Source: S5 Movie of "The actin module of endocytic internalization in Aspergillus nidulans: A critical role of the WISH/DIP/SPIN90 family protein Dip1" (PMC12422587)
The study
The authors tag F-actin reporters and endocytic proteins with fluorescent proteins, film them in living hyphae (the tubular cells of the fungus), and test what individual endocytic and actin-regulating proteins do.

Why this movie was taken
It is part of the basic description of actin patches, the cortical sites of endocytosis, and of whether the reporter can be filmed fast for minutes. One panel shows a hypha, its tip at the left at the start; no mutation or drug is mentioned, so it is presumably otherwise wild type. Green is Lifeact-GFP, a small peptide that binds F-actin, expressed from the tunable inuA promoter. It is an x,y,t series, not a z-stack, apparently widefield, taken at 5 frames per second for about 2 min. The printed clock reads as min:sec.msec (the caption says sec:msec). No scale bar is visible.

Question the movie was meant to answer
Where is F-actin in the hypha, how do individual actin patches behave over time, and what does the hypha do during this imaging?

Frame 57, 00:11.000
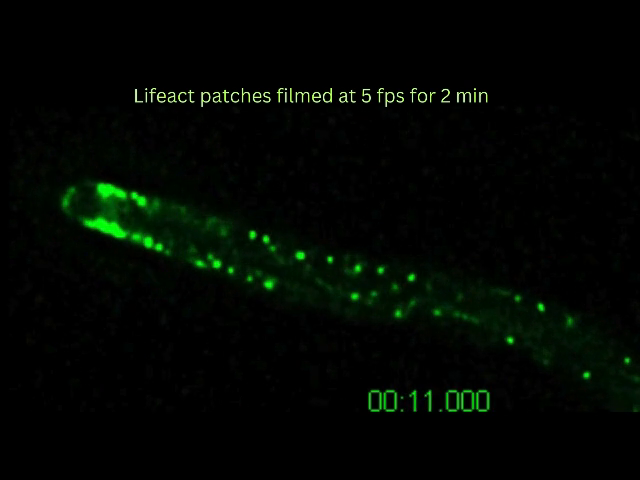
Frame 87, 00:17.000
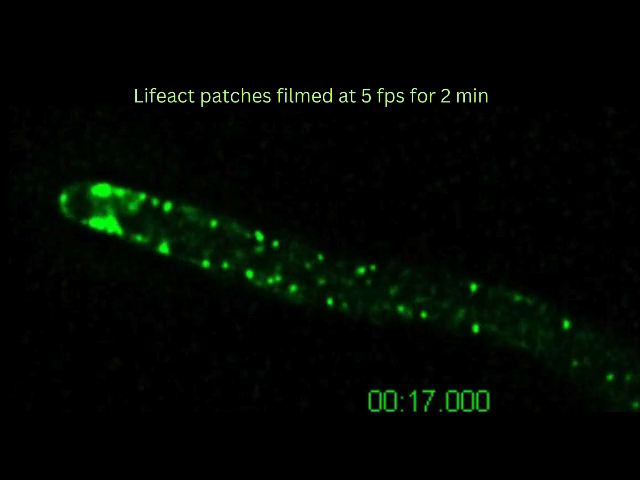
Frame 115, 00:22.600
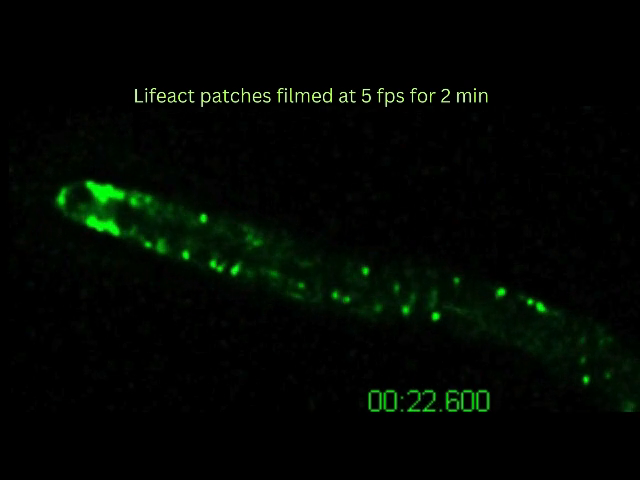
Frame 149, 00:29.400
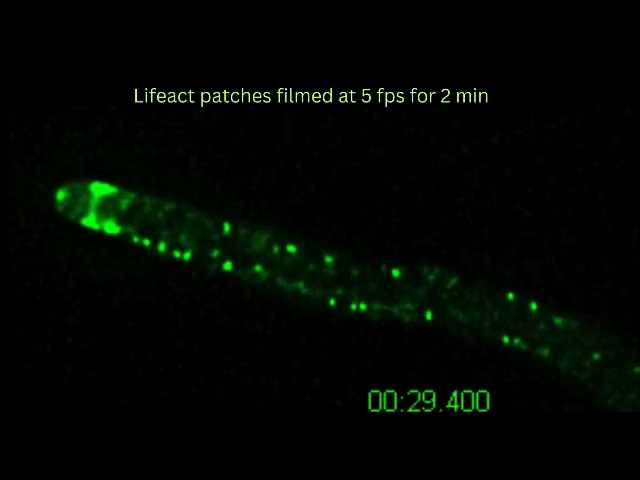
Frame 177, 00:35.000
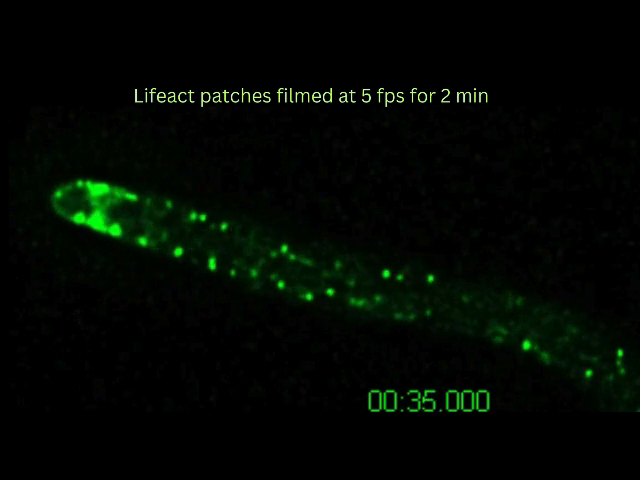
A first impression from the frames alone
Recurrent transverse F-actin hoops behind the collar, already present near 6.6 s. Seen: a thin strand crosses the whole hypha about one hyphal width behind the collar cross-band at 6.6 s (frame 35), which the notes missed. Similar strands appear at 1:19-1:25, where the strand joins a bright patch on each flank, at 1:34-1:40, and faintly at 1:56-1:57. At 1:15-1:16 the collar interior shows two parallel cross-strands, and at 1:39 there are separate front and rear bars. Inference: the collar may be a stack of short-lived circumferential hoops, or patches may initiate along hoop-like tracks, rather than being a random cloud of sites. Transient hoops so near the tip and lasting seconds do not fit septation. Aligned patches on the upper or lower face, seen out of focus in widefield, are the main alternative.

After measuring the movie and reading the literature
Brief actin bands cross the fungal tip
In one filmed fungal tip, four clear bands of actin formed across the tube just behind the actin collar during two minutes, each for about 5-9 seconds; what they are is untested, but surface patches or actin joined to patches are more likely than a new kind of ring.

What the bands are is untested: no z-stack covers them, no opened movie has Lifeact and ArpC1 in the same cell, and the formin-mutant movie could not decide. That they exist is well supported in one hypha.

The endocytic collar is a belt of actin patches just behind the growing tip. The first reader saw strands crossing the hypha farther back and suggested short-lived hoops. I straightened the hypha, removed duplicate frames and asked how often five lanes across the interior are bright at the same axial position. Just behind the collar this held for 10.0% of position-frames, against 1.3% or 0.4% in two shift nulls. Four strong episodes, of about 5-9 s, match the reader's times. Weak episodes are unreliable: one null gave up to 21 events against 26 observed. A shift null also cannot exclude one blurred blob covering several lanes, though the bands at 6.6 s and 1:19 look strand-like.

Several measurements count against closed hoops. These two bands fill in from the flanks. The outermost interior lanes are uncorrelated over the whole movie, and transverse lines are no commoner than longitudinal ones. Patches on opposite flanks are not paired at zero shift.

The bands are 7.8-10.2 px wide along the axis, against 5.7 px for in-focus flank patches and 7.6 px for other mid-width blobs. This fits actin on the out-of-focus upper or lower surface, but also a thick bundle. One hypha with ArpC1-GFP, a part of the branched-actin machinery, also shows bands: 4.9% against 1.1% (99th percentile 3.8%), one clearly curved and continuous. The excess is small, the nine events are shorter (about 2-4 s) and the zone overlaps that cell's longer collar.

I favour patch-related cortical actin (about 55%) over cable segments (25%), true hoops (10%) and chance overlap of blurred patches (10%). That Lifeact and ArpC1 show the same structure is inference from two different cells.

The source paper, the nearest work I opened, shows the collar as a ring of patches, links between neighbouring patches and diffuse actin between the collar's sides. What is left as new is the brief full-width bands behind it. Figs 6-16 and the supplementary figures were not opened, including Fig 10 on ArpC1. Lifeact can itself show a slower mesh.

A fast z-stack of Lifeact with ArpC1 in one cell would separate a cortical arc, a cable and unaligned patches.

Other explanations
1. Transverse stretches of cortical cable or nascent 'worms', about 25%. For: 2 of the 4 strong bands look smooth and spread from a flank; the first adjoins a curved longitudinal strand (frames 36-43); the paper shows patches giving rise to cables. Against: Arp2/3-labelled bands occur. Formin dependence untested.
2. True circumferential hoops or tracks on which patches start, about 10%. For: bands near-transverse; bright flank patches at both ends of the 1:19 band (1 event). Against: no flank pairing at zero shift, outer lanes uncorrelated, filling from the flanks; no z-data.
3. Overlap of unrelated blurred patches, about 10%. For: one large out-of-focus blob can cover several lanes and the shift nulls do not exclude that; the 558-598 episode looks beaded. Against: strand-like appearance of two bands; oblique lines nearly absent.
4. Septation ring: very unlikely; seconds long, no constriction seen.

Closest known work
Nearest opened: PMC12422587 (the source, passages and Figs 1-5). Same: collar as a ring of patches, links between neighbouring patches, cables arising from patches. Left as new: full-width transverse bands just behind the collar, 4 strong episodes in one Lifeact hypha, and similar bands in one ArpC1-GFP hypha.
PMC4860496 (opened in passages): A. nidulans Lifeact-GFP shows cables and a slower mesh-like structure that depends on expression; rings at septation. Differs: no brief transverse bands in the passages read.
Abstract only: PMC4011870 (Neurospora septal tangle to ring, minutes); PMC3365027 (Neurospora collar of coronin, fimbrin, Arp2/3); PMC12387980 (collar ontogeny).

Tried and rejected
Pairing of flank patches across the hypha: none at zero shift. Sharp mid-plane strands: not favoured by width. ArpC1 as an expected negative for cables: came out positive, modestly. sepA1 as a formin test: undecided. Repeated frames, bleaching or a focus jump as the cause: rejected. Weak events at threshold 0.3: not relied on, since axial-shift nulls reach 21 against 26.

